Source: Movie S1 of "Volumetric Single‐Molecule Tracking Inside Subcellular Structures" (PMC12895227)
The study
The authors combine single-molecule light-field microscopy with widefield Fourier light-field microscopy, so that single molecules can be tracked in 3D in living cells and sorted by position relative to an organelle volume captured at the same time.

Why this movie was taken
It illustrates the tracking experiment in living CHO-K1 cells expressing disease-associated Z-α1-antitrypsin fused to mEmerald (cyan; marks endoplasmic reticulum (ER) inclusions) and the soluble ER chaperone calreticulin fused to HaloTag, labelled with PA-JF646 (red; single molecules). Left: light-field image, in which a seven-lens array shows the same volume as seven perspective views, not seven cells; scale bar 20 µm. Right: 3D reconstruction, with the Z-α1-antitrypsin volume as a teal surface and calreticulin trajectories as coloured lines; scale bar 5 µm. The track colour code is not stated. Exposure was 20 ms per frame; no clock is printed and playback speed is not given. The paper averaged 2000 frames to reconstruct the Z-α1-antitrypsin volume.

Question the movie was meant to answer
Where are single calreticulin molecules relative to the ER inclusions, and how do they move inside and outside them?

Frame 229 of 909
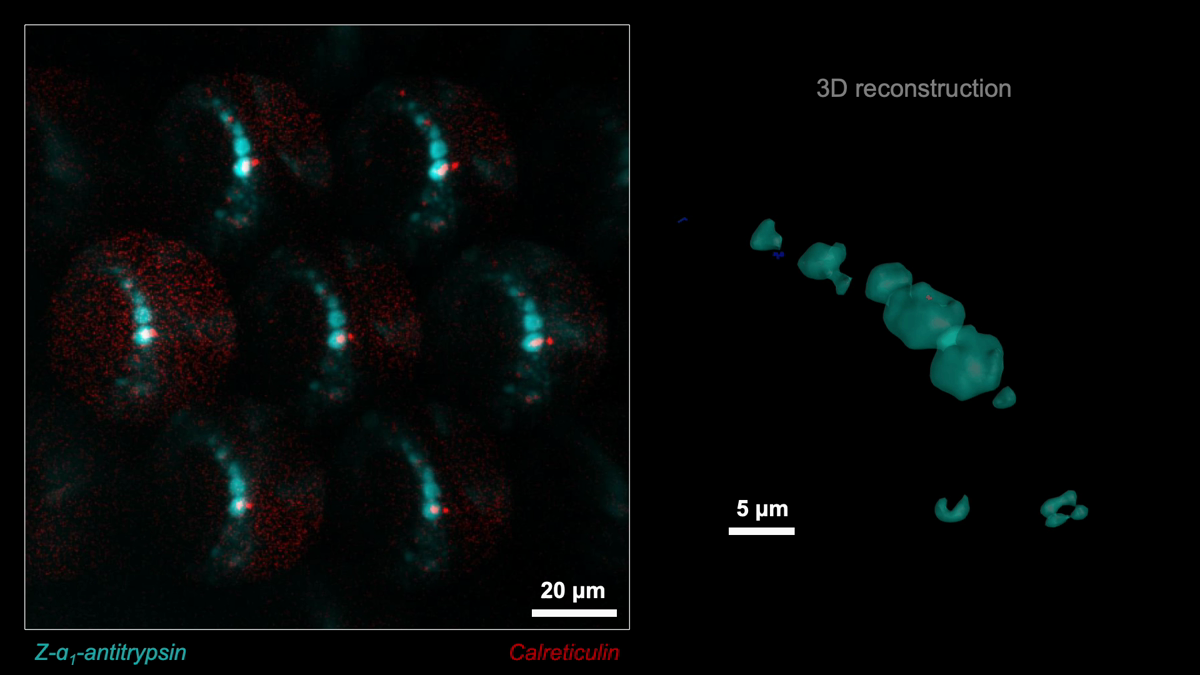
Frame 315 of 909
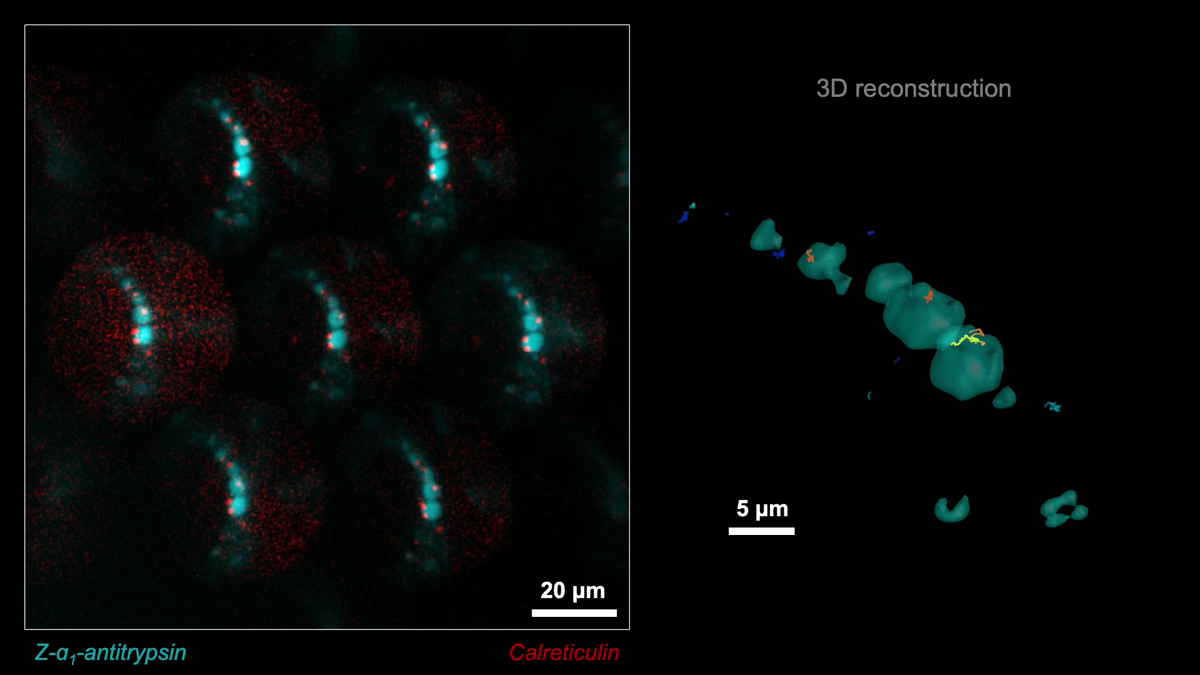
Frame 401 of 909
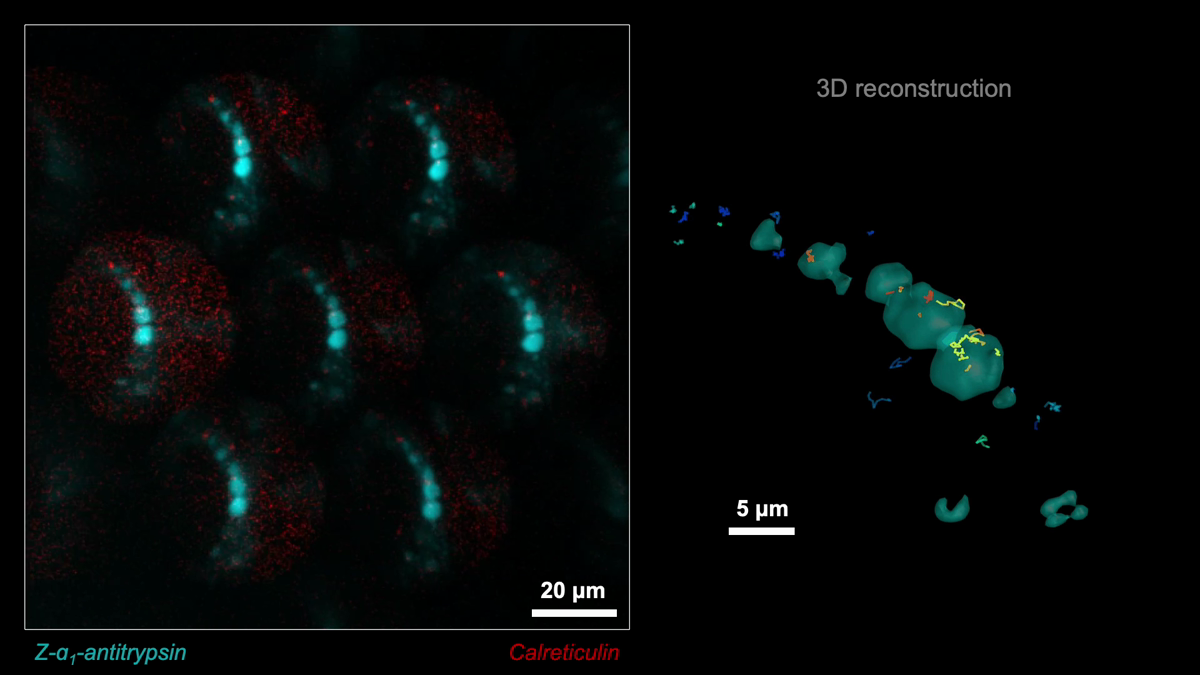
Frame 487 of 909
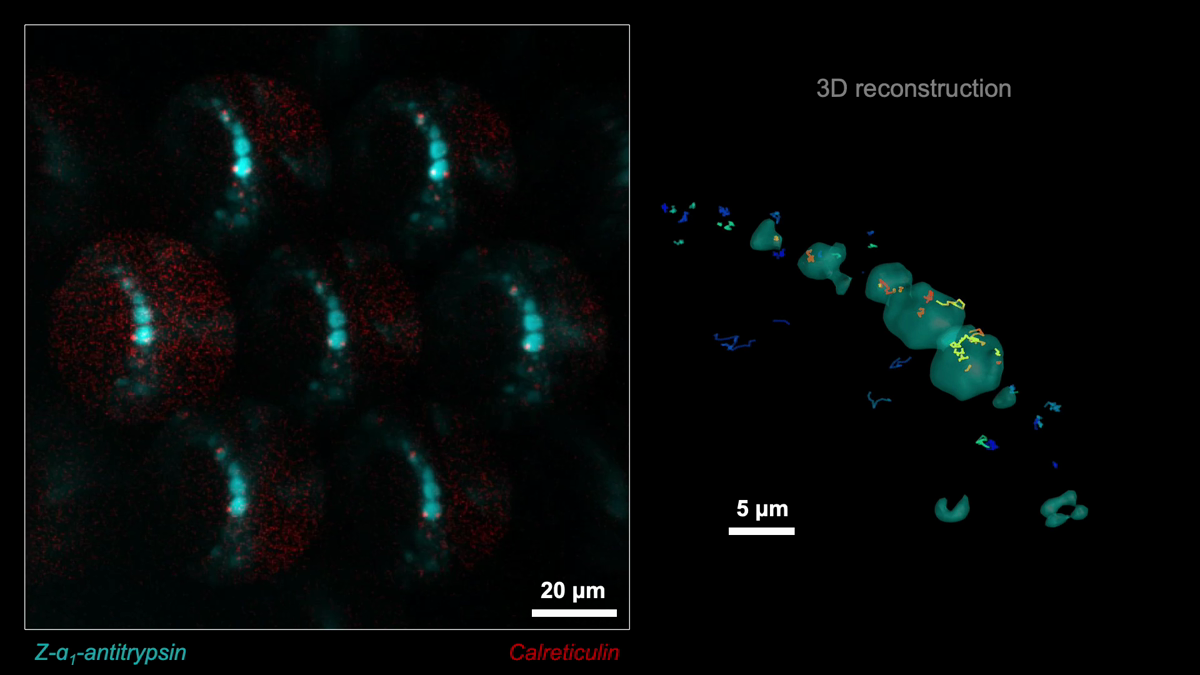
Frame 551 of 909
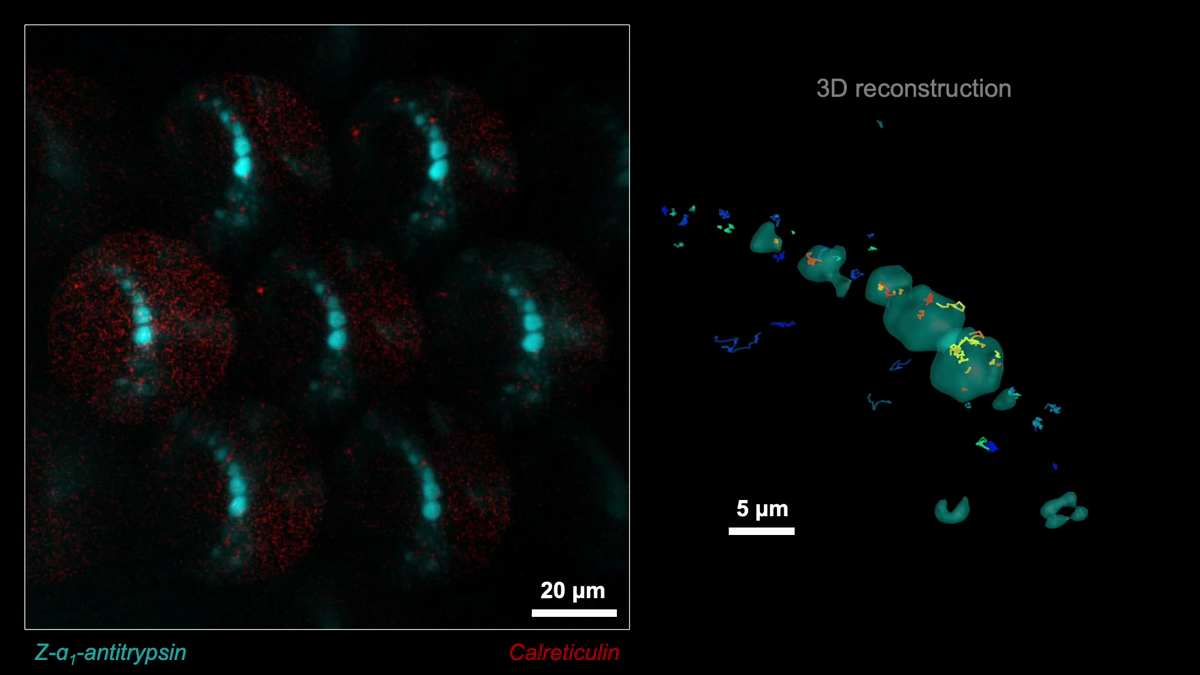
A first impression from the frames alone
The most extended paths over the store run at a junction and a margin. Frames: at the contact between the two largest bodies a path grows to about 2.6 µm across, and another about 2 µm long follows the margin of the neighbour and partly leaves its drawn surface. Paths drawn over the interior of the neighbour and over the smaller bodies are mostly compact. Inference: calreticulin may move along a thin lumenal layer between the polymer and the ER membrane, or through a lumenal bridge between touching bodies, while the polymer core slows it. That would be a surface-layer route rather than simple inside/outside behaviour. Established: other work found slow calreticulin recovery in inclusions with immobile polymer, but bulk bleaching would average a fast shell and a slow core. Only a few paths support this, and projection hides depth.

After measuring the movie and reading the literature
Two long paths, no evidence of surface lane
The two longest drawn paths really are near a contact and an edge of protein-filled ER compartments, but only one of them lies at the edge, path length does not depend on distance from the edge in this cell, and nothing shows a surface route or a bridge.

The test that would decide this, mobility and direction against 3D distance from the inclusion surface, cannot be run here: the movie is one projection of one cell, and the paper has no second movie.

Cells making Z-α1-antitrypsin store it in swollen, polymer-filled pieces of ER. The first reader saw the longest calreticulin paths over these stores at a contact and a margin, and proposed a fast surface layer or a bridge between touching bodies.

The ranking is right. Of 37 path pieces segmented over the stores, the two longest are the reader's, 2.68 and 2.18 µm; the next is 1.47 µm, and 31 are below 1 µm. The details need correcting. The junction drawing gains pixels at both ends in the same updates, up to about 1.9 µm apart, so it is probably two or more molecules; the left one spans roughly 2.2 µm. It runs about 0.9 µm inside the projected outline, and I saw no crossing. The margin path overhangs by at most 0.24 µm, less than a voxel and below the surface resolution; the authors warn of such misplacements.

A weaker 2D version of the surface-layer test came out negative. Extent was unrelated to distance inside the outline (rho -0.10, p 0.56) but rose with drawing duration (rho 0.51, p 0.001). Of six pieces at least 1 µm long, one was within 0.4 µm of the edge and five were 0.8 µm or deeper. With only two pieces near the edge, this cannot exclude a layer.

Some results go against an ordinary reading. The margin molecule is fast, 0.30 µm per drawing event against 0.15 for the junction arm. Simple diffusion at the paper's average coefficients explains it poorly if each update is one raw frame, and only as a tail event otherwise. How many raw frames an update holds is not stated, steps do not settle it, and drawing could not be matched to the left panel. A wrong link is possible.

Still, the paper's 24,836 tracks show faster, more variable motion inside inclusions with a long tail, which can supply such extremes. Its localisations fill inclusions without a visible rim in projection.

The bridge is least likely: in CHO cells, contacting inclusions almost never shared a lumen.

Seen: two long paths, one at an edge. Untested: the cause. I read them as selected extremes of the heterogeneity already reported; a surface layer remains a cheap question for the deposited 3D tracks.

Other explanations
1. Fast surface layer with slow core (about 8%). For: one fast, edge-hugging path (1 of 37). Against: no relation of extent to 2D edge distance (rho -0.10); junction path about 0.9 µm inside the outline; Figure 4c cutaway shows extended inside tracks spread through the body. Low power at the edge (2 pieces), so not excluded.

2. Tracking error: different molecules joined within the 500 nm search radius and one dark frame, or the eye joining neighbouring tracks (about 11%). For: both ends of the junction drawing grow together, so visual merging is likely there; the margin path's large steps (0.14-0.52 µm) could include wrong links. Against: growth is continuous. Not testable, because drawing and left panel could not be matched.

3. Lumenal bridge (about 1%). For: the path ends beside the contact. Against: no crossing seen in the one contact examined; in CHO cells, EM found that contacting inclusions almost never share a lumen, and FLIP agreed.

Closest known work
PMC12895227 (opened; source, nearest): same protein, cells and method; faster, more variable motion inside inclusions. Not in it: distance-to-surface or contact analysis.

PMC5102109 (opened passages): small ER proteins move freely through the polymer matrix; contacting inclusions almost never share a lumen; contents exchange by vesicular transport. Same cell type; differs in using bulk bleaching of mCherry-ER and BiP. Bears against the bridge.

PMC8993113 (opened passages): solid Z-α1-antitrypsin matrix slows ER proteins; calreticulin recovers slowly in immobile inclusions. Differs: FRAP/FCS in inclusions, single-particle tracking in tubular ER. The passages read held no shell/core comparison.

Left as new: only the untested idea of a fast layer under the surface.

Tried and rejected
Matching drawn paths to left-panel molecules: no lockstep correlation; timing scan barely beat a reversed-time null. 3D depth: not recoverable from one fixed projection. Raw frames per update from step size: inconclusive. First segmentation gave spurious 'blue' fringe pieces; the hot-colour version is used for counts. It can still merge or split touching paths, and omits frames 543-601, when surface and tracks shift about 4.8 px. My earlier 'long paths are not confined to junctions' is narrowed: none elsewhere over the stores exceeds 1.5 µm in a check. Drawn pieces away from stores reach about 1.8 µm in frames 311-339. Three literature searches (17, 18, 23) and one more (28) found nothing closer; this is not proof of absence.

